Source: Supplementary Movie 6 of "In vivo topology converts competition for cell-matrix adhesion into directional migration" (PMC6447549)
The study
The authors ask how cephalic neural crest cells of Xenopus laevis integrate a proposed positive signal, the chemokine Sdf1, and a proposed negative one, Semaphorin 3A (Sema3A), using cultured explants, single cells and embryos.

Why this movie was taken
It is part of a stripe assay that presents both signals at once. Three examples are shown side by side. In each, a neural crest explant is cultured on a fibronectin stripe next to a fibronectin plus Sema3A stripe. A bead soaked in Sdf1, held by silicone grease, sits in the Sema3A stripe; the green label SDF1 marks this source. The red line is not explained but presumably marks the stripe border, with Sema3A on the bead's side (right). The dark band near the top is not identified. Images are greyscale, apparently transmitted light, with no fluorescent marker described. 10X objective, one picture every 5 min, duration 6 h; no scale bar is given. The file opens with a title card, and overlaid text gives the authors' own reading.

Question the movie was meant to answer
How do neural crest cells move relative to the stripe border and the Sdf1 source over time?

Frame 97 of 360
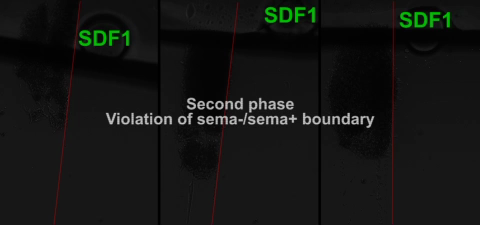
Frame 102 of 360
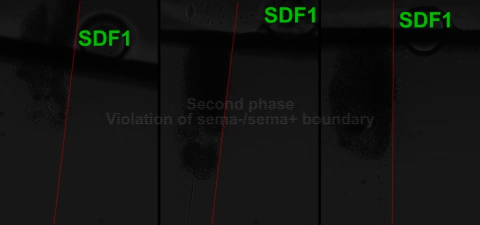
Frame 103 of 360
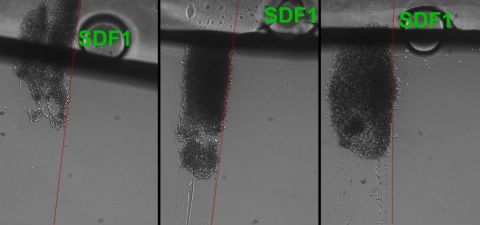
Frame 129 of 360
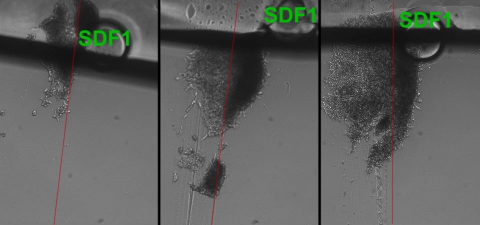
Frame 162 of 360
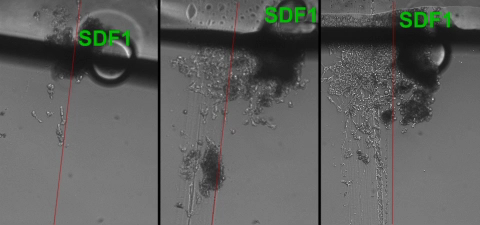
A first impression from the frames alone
Bulk tissue relocates to the invading front, with a sharp thickness step that first coincides with the Sema3A border and then leaves it. Seen: by frames 123-129 the dense tissue lies mostly on the Sema3A side and a thin sheet on fibronectin, with the step almost on the line. By 138-145 the step has moved inside the Sema3A stripe and a translucent sheet spans the border. Usual explant spreading puts a thin margin ahead of a thick core; here the thick mass leads. Inference: at first Sema3A may limit flattening so that entrants heap up, then convergence on Sdf1 or recovered adhesion moves the step. Upper layers could also roll over cells already attached below.

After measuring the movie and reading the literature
Dense cell mass leads toward attractant across border
In two of two clearly visible frog neural crest explants, the darkest and probably thickest part moves first into a repellent-coated stripe toward an attractant bead and leaves a thin sheet behind; its rear edge passed the stripe border without stopping in one explant and lingered there briefly in the other.

When explants of frog neural crest cross from fibronectin into a Sema3A stripe toward an Sdf1 bead, the darkest and probably thickest part goes first, in 2 of 2 explants that could be measured. What causes this cannot be settled here: no bead-without-Sema3A movie was available, and there are no height maps or layer labels.

In the middle explant the share of optical density on the Sema side rises from 0.06 to 0.92 between frames 103 and 139; in the third it reaches 0.78, more slowly. A pale sheet remains on fibronectin and later scatters.

Does the border set the thickness step? The two explants disagree. With the drawn red line removed, because it creates a false edge exactly there, the middle step slows from 2.9 to 1.5 pixels per frame but does not stop, and it is tilted against the border, so different rows cross at different times. In the third explant the step does dwell, within 3 pixels of the border for nine frames at 0.5 pixels per frame, then moves inward. Darkness does not rise on entry, but the tissue is near the black floor of the image, so piling up could be hidden.

The simplest account is that a cohesive mass migrates as a body and leaves spread cells behind. In the middle explant, thin and dense tissue on fibronectin first move together; later the dense mass moves about 2 pixels per frame and the thin fibronectin sheet 0.3-0.5. Rolling over and shedding from the rear would look the same.

The paper supplies the most useful comparison. Supplementary Fig. 4b is this same explant, dark mass on the border and then inside the stripe. Supplementary Fig. 4a, one pictured control without Sdf1, already has a dense mass against the border and a thin sheet behind, all on fibronectin. So the asymmetry needs neither Sdf1 nor entry into Sema3A, but that control still has a border, which may pack the mass. The asymmetry also precedes entry in explants 1 and 3.

Other movies do not repeat the pattern: Movie 5 is saturated, and in Movie 7 thin cells enter first while the mass stays behind. The nearest opened paper, with the same beads on plain fibronectin, says the cells move toward Sdf1 in dense groups; a thick chemotactic mass shedding its rear is described in Dictyostelium.

Verdict: observation confirmed in 2 of 2; convergence of the dense mass on Sdf1 fits best; a border hold is seen in 1 of 2 and its cause is untested. Already pictured in the source, unmeasured, and of modest interest.

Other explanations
1. Sema3A limits flattening, or the border packs the mass, and so sets the step (first reader). For: explants on uniform Sema3A stay round and compact (paper text); explant 3 step dwells 9 frames; the no-bead mass abuts the border. Against: no rise of peak OD on entry, though near the black floor; the middle step tilts and does not stop; asymmetry precedes entry. About 0.2 as main cause; about 0.5 as a contributor. Untested without a border-free bead control.
2. Upper layers roll over attached lower cells. For: dense and thin parts move at different speeds. But shear or shedding from the rear predicts the same; a projection cannot separate layers. About 0.15, overlapping the main explanation; cannot tell.
3. Optical or display artefact (focus, grease shadow, red line). The red line makes a false edge, removed by masking; the dense mass moves about 50 px on a steady background. About 0.03.
4. Bead movement drags tissue. Beads shift in explants 1 and 3 (supplied stills), but explant 2 shows the pattern with no obvious bead shift, judged by eye. About 0.05.

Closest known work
Nearest opened: PMC2913244, Theveneau 2010 (passages): same cells and grease-held Sdf1 beads on fibronectin without Sema3A; NC cells 'appear to move toward Sdf1 in dense groups', and spread radially with PBS beads. Differs: no Sema border, no thickness profile in passages read; its movies could not be viewed.
PMC6447549 (source, opened: passages and supplement): same explant pictured, two-phase crossing reported; step not measured.
PMC12130873 (opened, passages): Dictyostelium swarms as active droplets shed cells at the rear. Same general form; other organism, no inhibitory border.
PMC12822358 (abstract only): mesenchymal NC clusters move to SDF-1 by rear contractility and front protrusions.
PMC8786814 (abstract only): theory of clusters on a stiffness gradient.
Left as new: only the measured position of the thickness step relative to a Sema3A border, in 2 explants.

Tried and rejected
A maximum-gradient detector put the step at u=-1 to -2 in many frames: this was the red overlay, replaced by a masked 70% rear-edge measure. Masking covers about 4 px each side, so positions within that zone are interpolated. The small lower cluster of the middle panel was tried as a control far from the bead: its front stayed within 2 px of the line to f163 and its centroid at about -5 to -11 px (-2.5 at f167), so it stopped at the border while the near-bead mass crossed; too small and pale to test a step. Movie 5 brightness as thickness: rejected for saturation. Figure pixels were not available to scripts, so Supplementary Fig. 4a is judged by eye.

